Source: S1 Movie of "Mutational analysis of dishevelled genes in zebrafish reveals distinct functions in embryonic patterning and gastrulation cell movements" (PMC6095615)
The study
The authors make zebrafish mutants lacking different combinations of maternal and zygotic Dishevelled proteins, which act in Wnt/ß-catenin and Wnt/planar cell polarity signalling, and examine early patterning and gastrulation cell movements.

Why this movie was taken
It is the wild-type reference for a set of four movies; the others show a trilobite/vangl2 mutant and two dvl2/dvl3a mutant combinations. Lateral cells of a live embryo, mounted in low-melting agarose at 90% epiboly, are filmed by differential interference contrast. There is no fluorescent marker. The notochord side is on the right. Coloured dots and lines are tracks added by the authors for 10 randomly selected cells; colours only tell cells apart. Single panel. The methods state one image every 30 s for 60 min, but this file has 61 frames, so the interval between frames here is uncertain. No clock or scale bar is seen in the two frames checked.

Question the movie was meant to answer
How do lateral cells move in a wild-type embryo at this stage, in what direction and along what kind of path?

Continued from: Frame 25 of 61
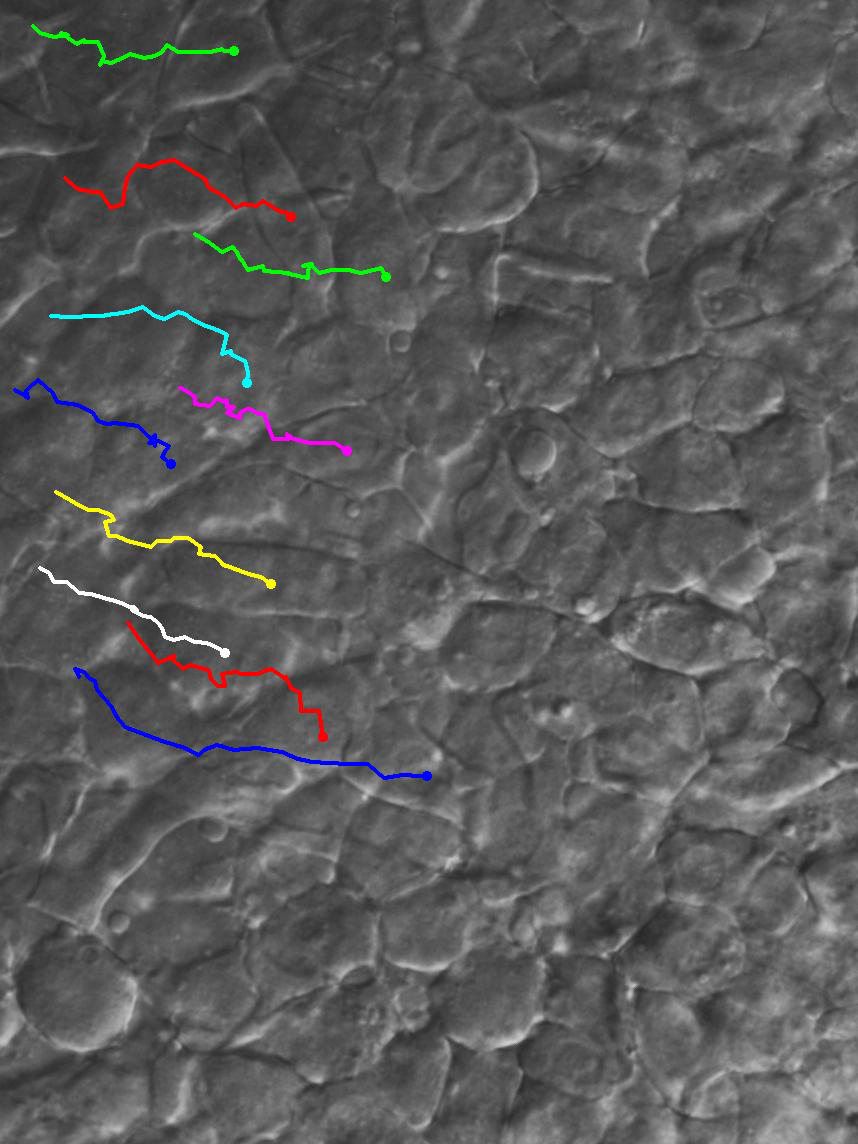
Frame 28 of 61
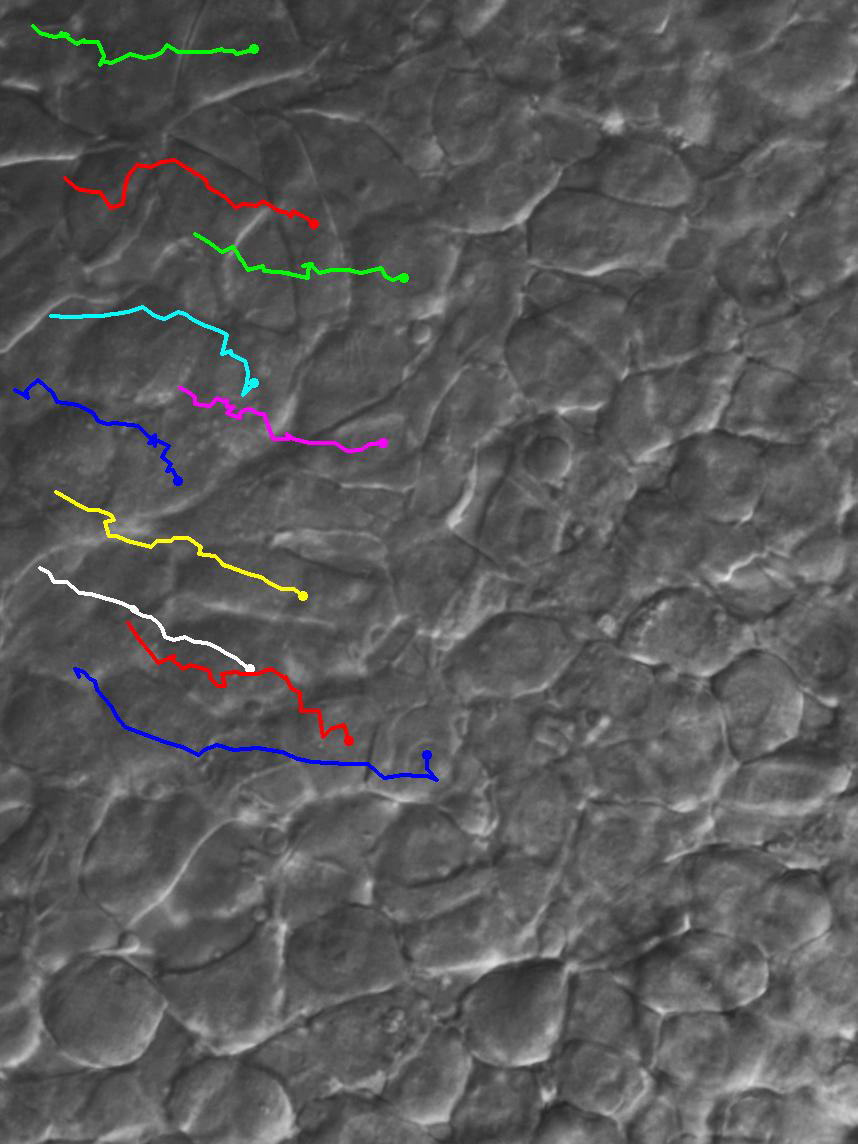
The lateral cells keep converging, and the fastest of them has now stalled, so the steering stays intermittent. The former jogger edges forward, slips back as far, then turns along the body axis with no net dorsal gain. The other nine gain ground. Several nearby tracked cells slant the opposite way along the axis, so drift alone cannot explain the turn. Probably its protrusions or contacts were rearranged as it met neighbours nearer the notochord, though a tracking error after the focal shift is possible.

The cell that led last time leads again at nearly twice the average, so fast phases can persist over several frames. Its slow neighbour still moves mainly along the axis, and another slips back before recovering.

Several untracked cells nearer the notochord move about the average, so shared tissue flow or drift persists. Far along the axis, a large rounded cell becomes teardrop-shaped, pointed toward the notochord where neighbours meet. That could be a protrusion or passive deformation; it has not divided.

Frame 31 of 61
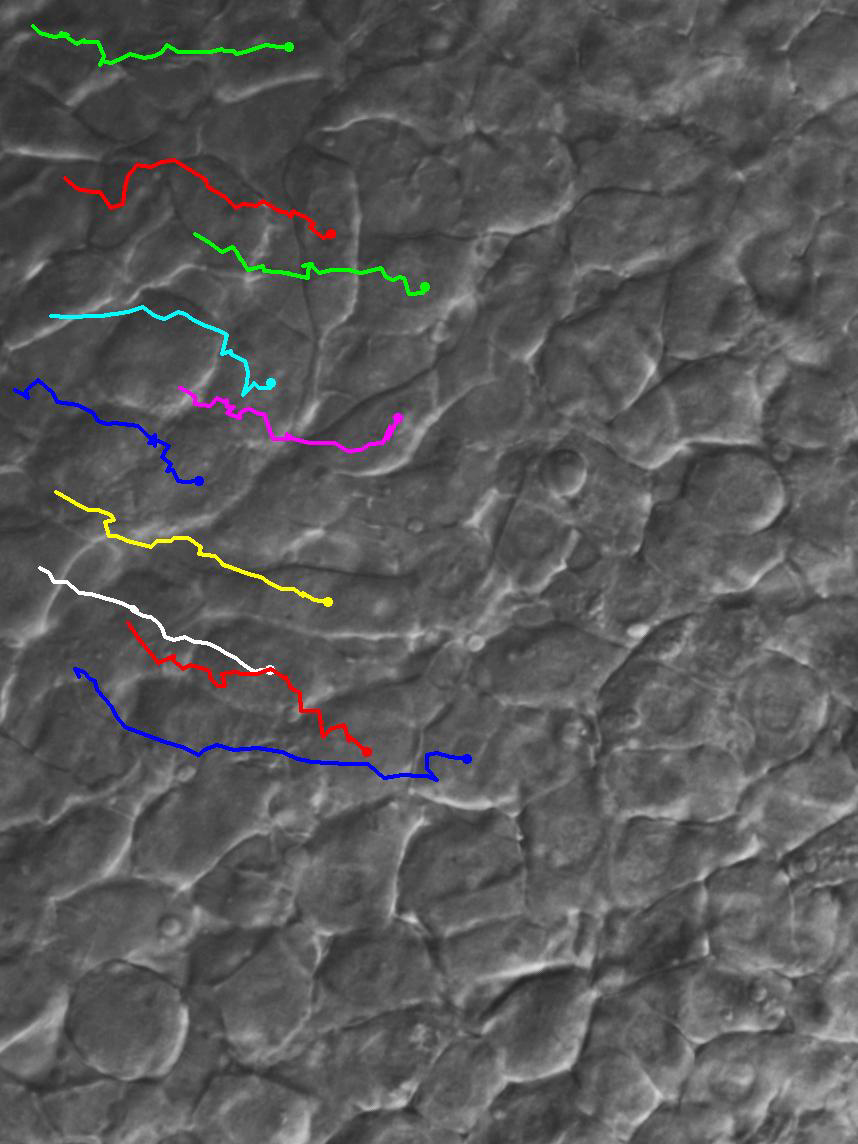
The lateral cells keep converging, and the stalled former jogger recovers: it resumes a nearly straight advance and again leads, at almost twice the average. Its stall was therefore temporary, not an arrest on meeting neighbours nearer the notochord. It travels on from its new axial position, so the earlier sideways step could still be real or a tracking jump.

All ten tracked cells gain ground. The previous leader becomes the slowest, stepping out and back along the body axis before ending farther along it. Two cells that had moved mainly along the axis turn straight toward the notochord, one mostly in the last step. These exchanges fit cells rebuilding protrusions and contacts under a lasting dorsal bias.

Nearer the notochord, an oval cell stays aligned mediolaterally and seems to lengthen and taper, as polarized cells would, though focal drift may contribute. The teardrop-shaped cell and a large round cell, both undivided, move slightly more than average, so shared flow or drift persists.

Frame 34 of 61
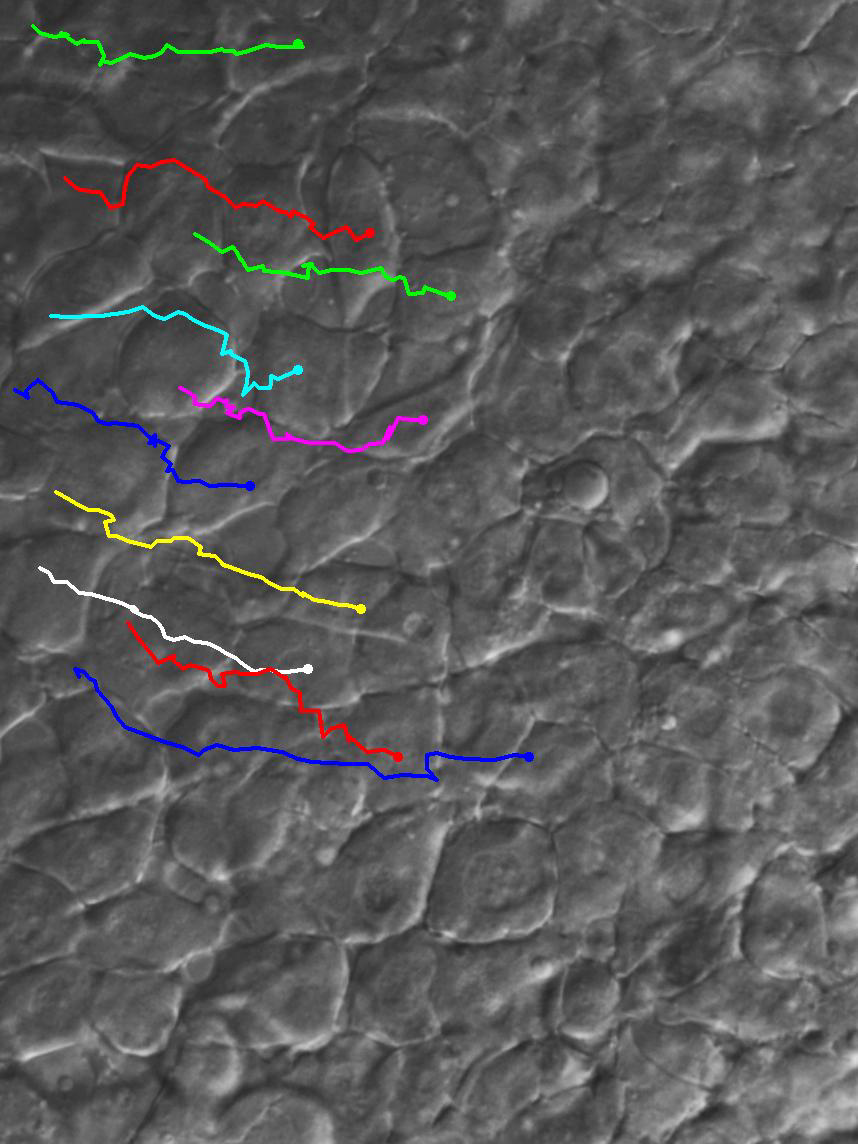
The lateral cells are converging more directly than before, while two cells divide among them. All ten tracked cells end closer to the notochord, most with little axial drift, which fits protrusive traction aligned mediolaterally under planar polarity input, though neither protrusions nor polarity proteins can be seen. The former jogger leads again at nearly twice the average, on an almost straight path but slowing at each step. A cell that long zigzagged along the axis accelerates to become second fastest. One cell barely gains, slipping back slightly at the last step, so traction still seems to rise and fall separately in each cell.

The teardrop-shaped cell pinches into two rounded daughters stacked along the body axis, so it was probably rounding for mitosis and its pointed end is weak evidence for a migratory protrusion. In the same step the large circular cell behind it splits into two daughters that lie side by side, obliquely but nearer the mediolateral direction, and move apart. Division orientation is therefore not uniform here.

A large untracked boxy cell with a clear nucleus moves about the average, so shared flow or drift still carries part of the advance.

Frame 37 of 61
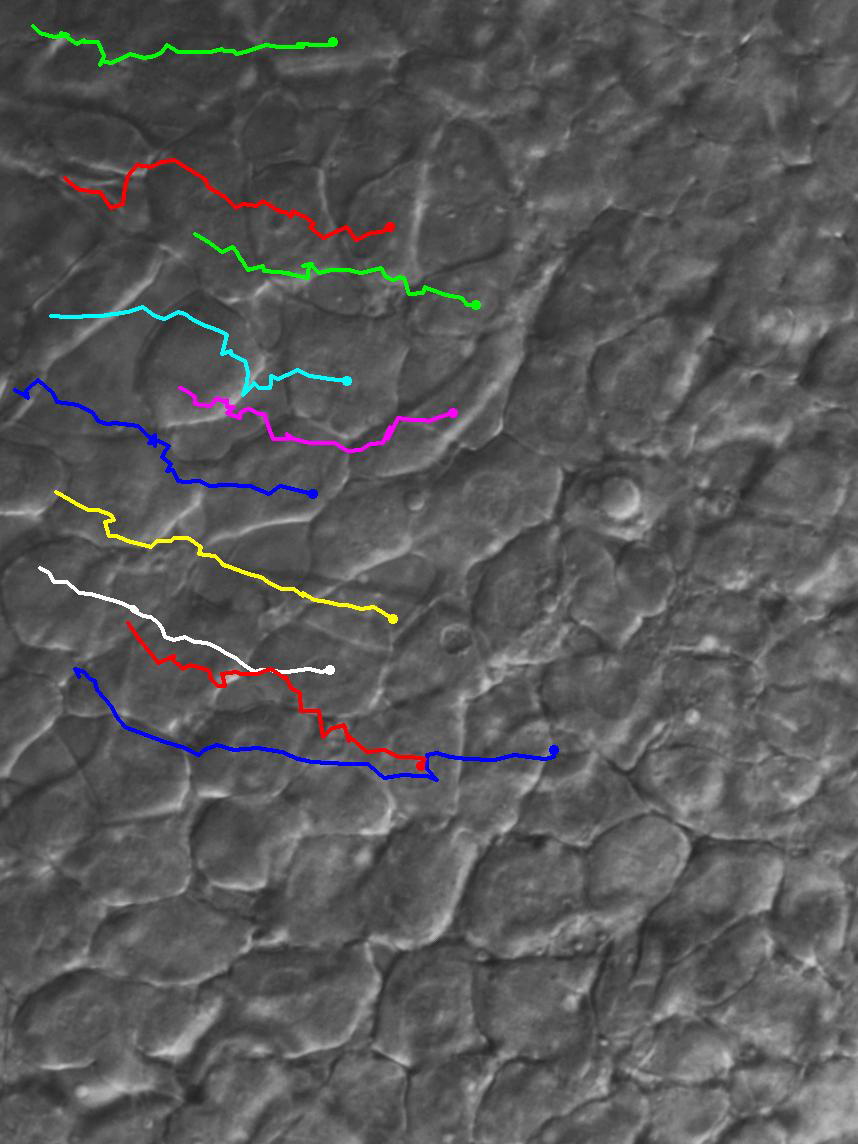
The lateral cells keep converging, and the lead changes again while two neighbours pause. All ten tracked cells gain ground. The new leader, which had recently left a long zigzag along the body axis, moves about twice the average, with its largest step last. The former jogger drops below average, slows at each step, then stops gaining and shifts slightly along the axis. Its close neighbour also stops at that last step but shifts the opposite way, so uniform drift cannot explain both. Probably their contacts or traction are being rearranged, though one step is little evidence.

Untracked cells, including the large boxy one and a cell carrying a round inclusion, move about the average, so shared flow or drift persists.

The boxy cell's smooth border becomes irregular, with small bumps facing a cleft, possibly membrane protrusions. The cell beside it takes a smooth oval outline, perhaps rounding before mitosis, though changing focus could produce either appearance and no division follows yet.

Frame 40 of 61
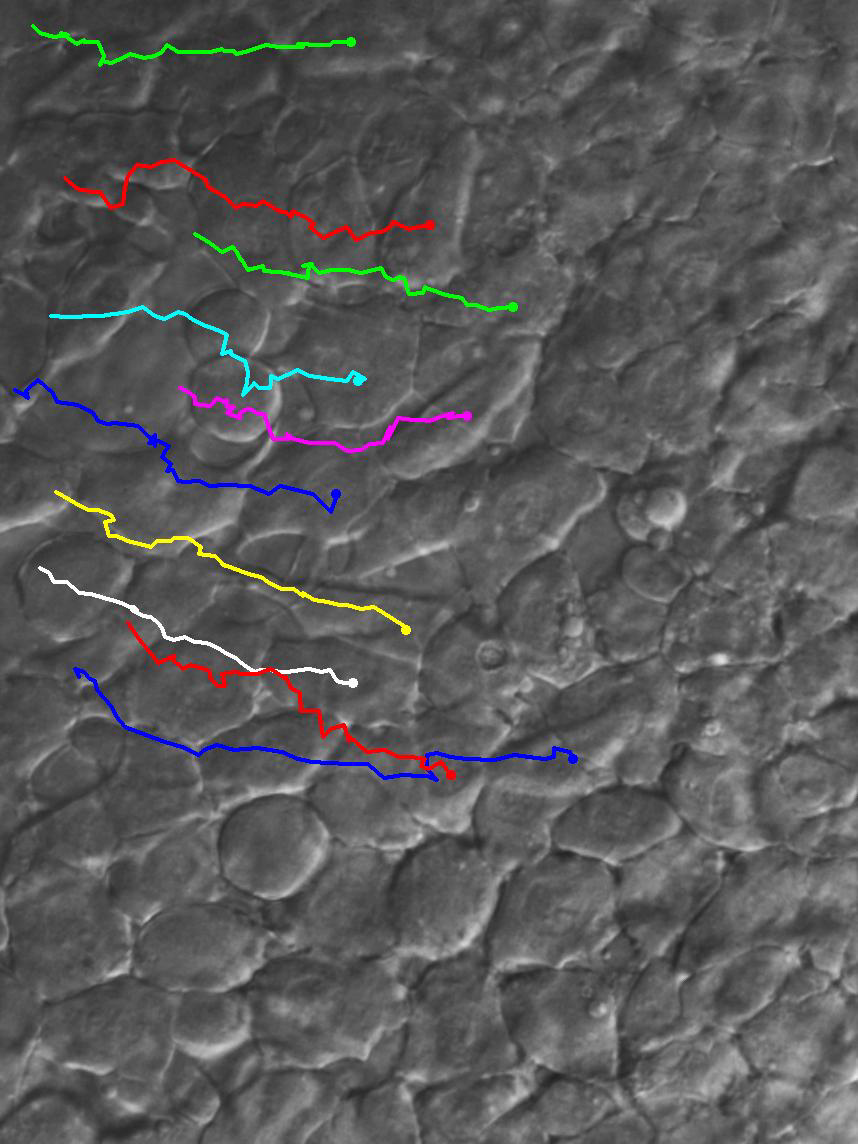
The lateral cells keep converging, and the pair that paused last time recovers. All ten tracked cells gain ground. The former jogger stays stalled for one more step, then jumps forward and slows again, while its neighbour advances at every step, so their pause was temporary. The lead passes to two other adjacent cells, one steady and one that hesitates before accelerating. The previous leader starts fast, swings back and forth along the body axis and then stops gaining, ending near the average. Last interval's second-fastest cell becomes the slowest, slipping back at the last step. Each cell probably still gains and loses traction on its own schedule.

Untracked cells nearer the notochord, including those carrying inclusions, move as far as or farther than the tracked average, so shared flow or drift remains substantial.

The smooth oval cell beside the boxy one becomes angular without dividing, which weakens my guess of premitotic rounding. A lens-shaped profile, long axis mediolateral, emerges beside it, but a focal shift may have exposed it. Farther from the notochord, a polygonal cell becomes smoothly circular, perhaps before mitosis.

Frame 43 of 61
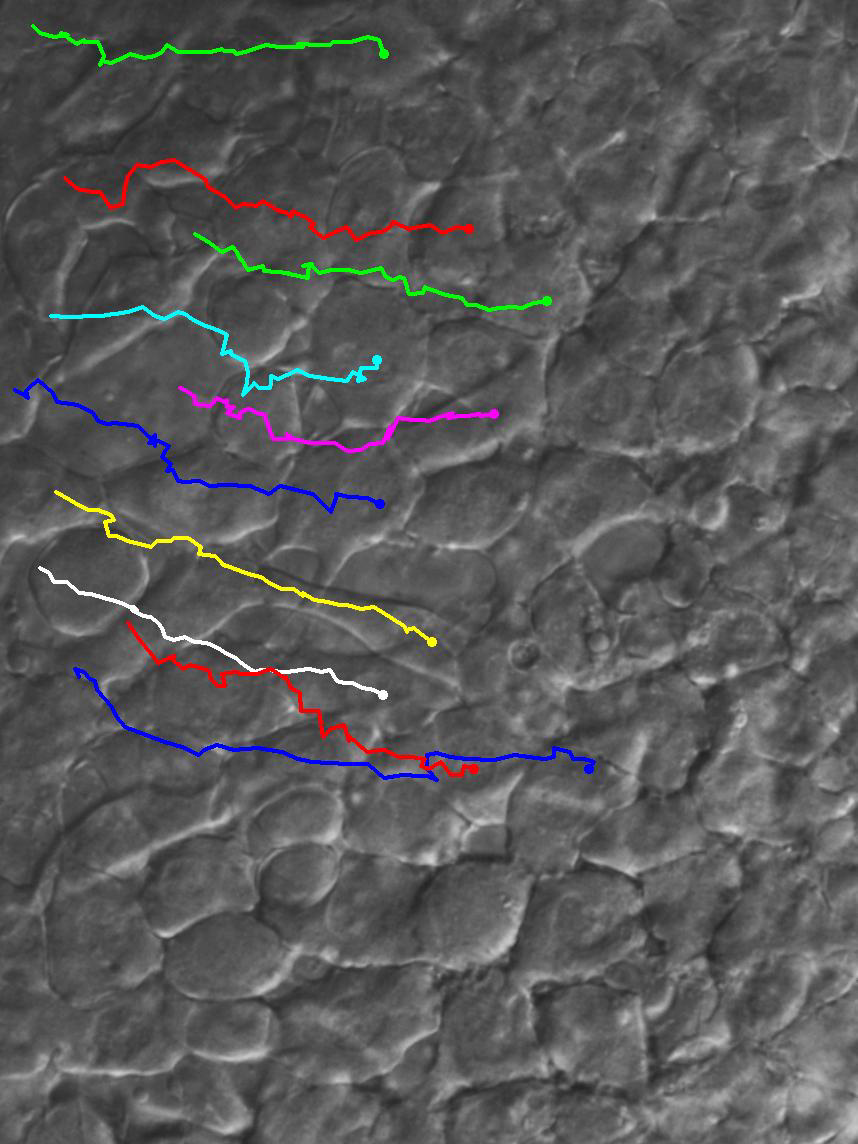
The lateral cells keep converging while one of them divides. The large circular cell suspected of preparing for mitosis stays round for two steps, lengthening slightly along the body axis. By the next frame, two smaller oval cells lie in its place, stacked along that axis. This supports my guess and matches most earlier pairs, though a few divisions in an unidentified layer cannot show planar-polarity control.

All ten tracked cells gain ground, with less spread than before: the leader, which had just jumped along the body axis, makes only about one and a half times the average. The former jogger advances for two steps, then slips back slightly while shifting along the axis; another cell also ends with a mainly axial step. Brief losses of traction probably continue, but untracked cells nearer the notochord move about the average, so shared flow or drift accounts for much of this advance.

The lens-shaped cell remains elongated mediolaterally but turns angular, perhaps through changing contacts or focus.

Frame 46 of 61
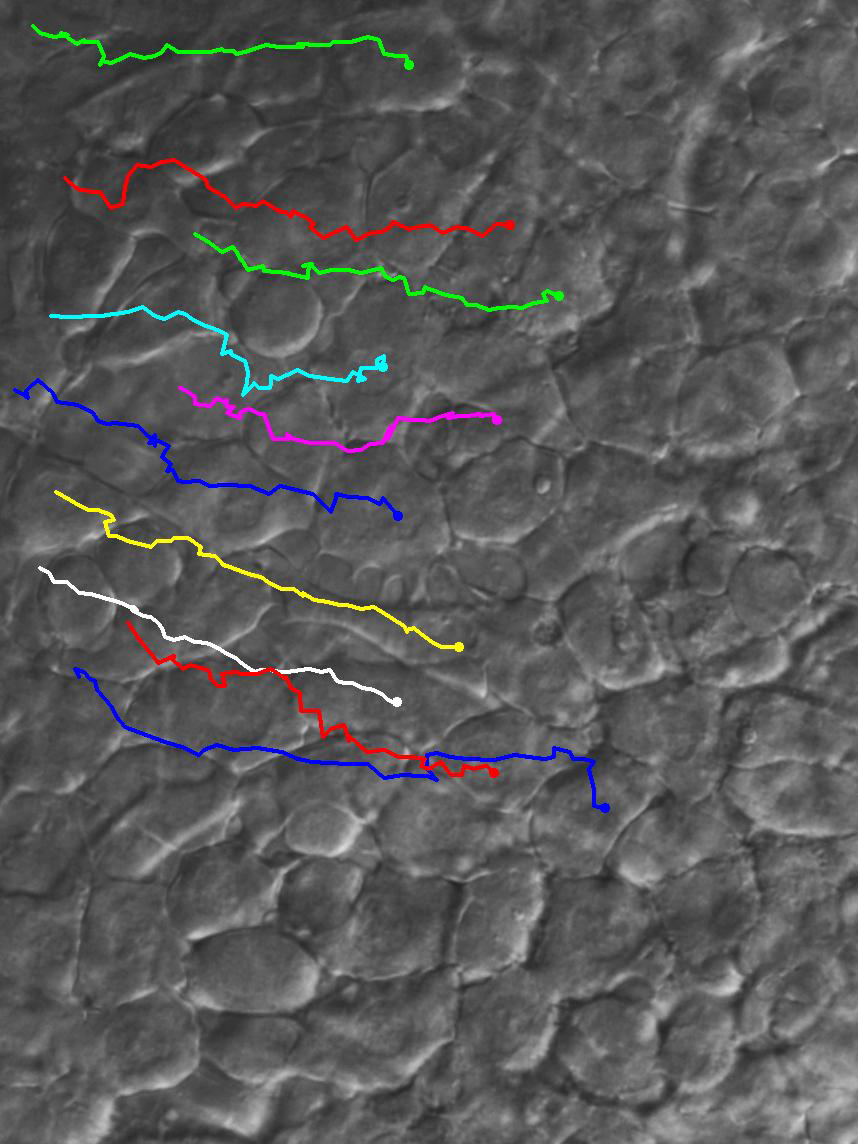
The lateral cells keep converging, with a wider spread of speeds. All ten tracked cells gain ground, but the new leader covers more than twice the average in a nearly steady advance, while two neighbours with adjacent paths almost stall. Each cell's traction probably still rises and falls separately.

The former jogger appears to turn sharply along the body axis for two steps before resuming dorsal travel, while its close neighbour hardly follows. The cell body, however, barely shifts that way: its marker moves from near the margin toward the centre. Much of this turn may therefore reflect marker placement, so abrupt axial steps in earlier notes are weaker evidence for steering.

Nearer the notochord, a round inclusion moves notochordward about as far as the average but opposite to most tracked cells along the axis, so simple drift cannot explain everything.

The recent daughters stay adjacent and move together. Another cell farther from the notochord looks smoothly circular, perhaps premitotic, but has not divided.

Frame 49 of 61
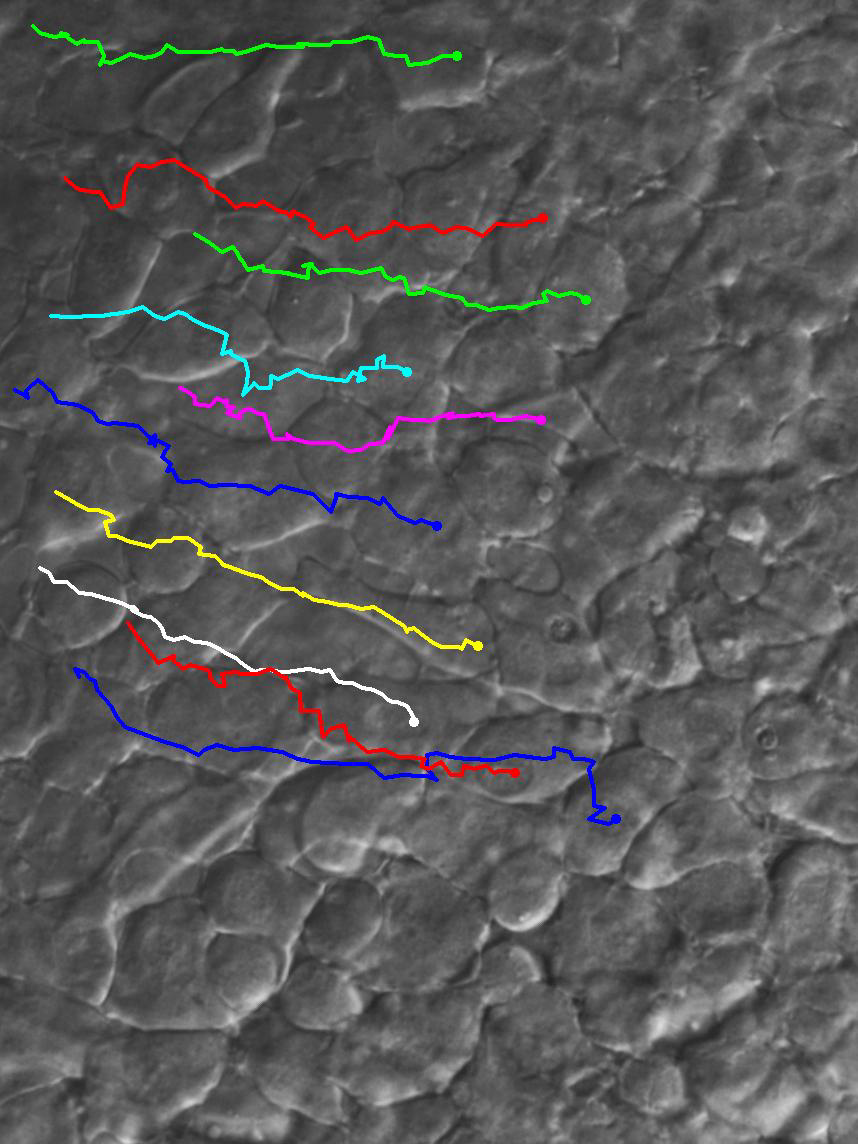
The lateral cells keep converging, and two of the surrounding cells divide. All ten tracked cells advance. They gain on three untracked cells nearer the notochord, identifiable by their inclusions, which move only about half as far or hardly at all. The tissue around those cells, however, travels most of the tracked distance, so the lag is local, perhaps in another layer, and is weak evidence for active convergence. The former jogger is slowest, seeming to slip back before recovering, although its cell body shows little retreat and marker placement may contribute. Another cell slows and turns along the body axis.

A large oval cell pinches, then separates into two round daughters side by side along the mediolateral direction. Nearer the notochord, a boxy cell is replaced by two round cells stacked along the body axis. Division orientation therefore remains mixed here, weakening any trend suggested by the axial pairs.

One tracked cell shows a mediolateral lens shape around its nucleus, consistent with polarization, though focus may have sharpened it. The circular cell suspected of approaching mitosis becomes angular without dividing.

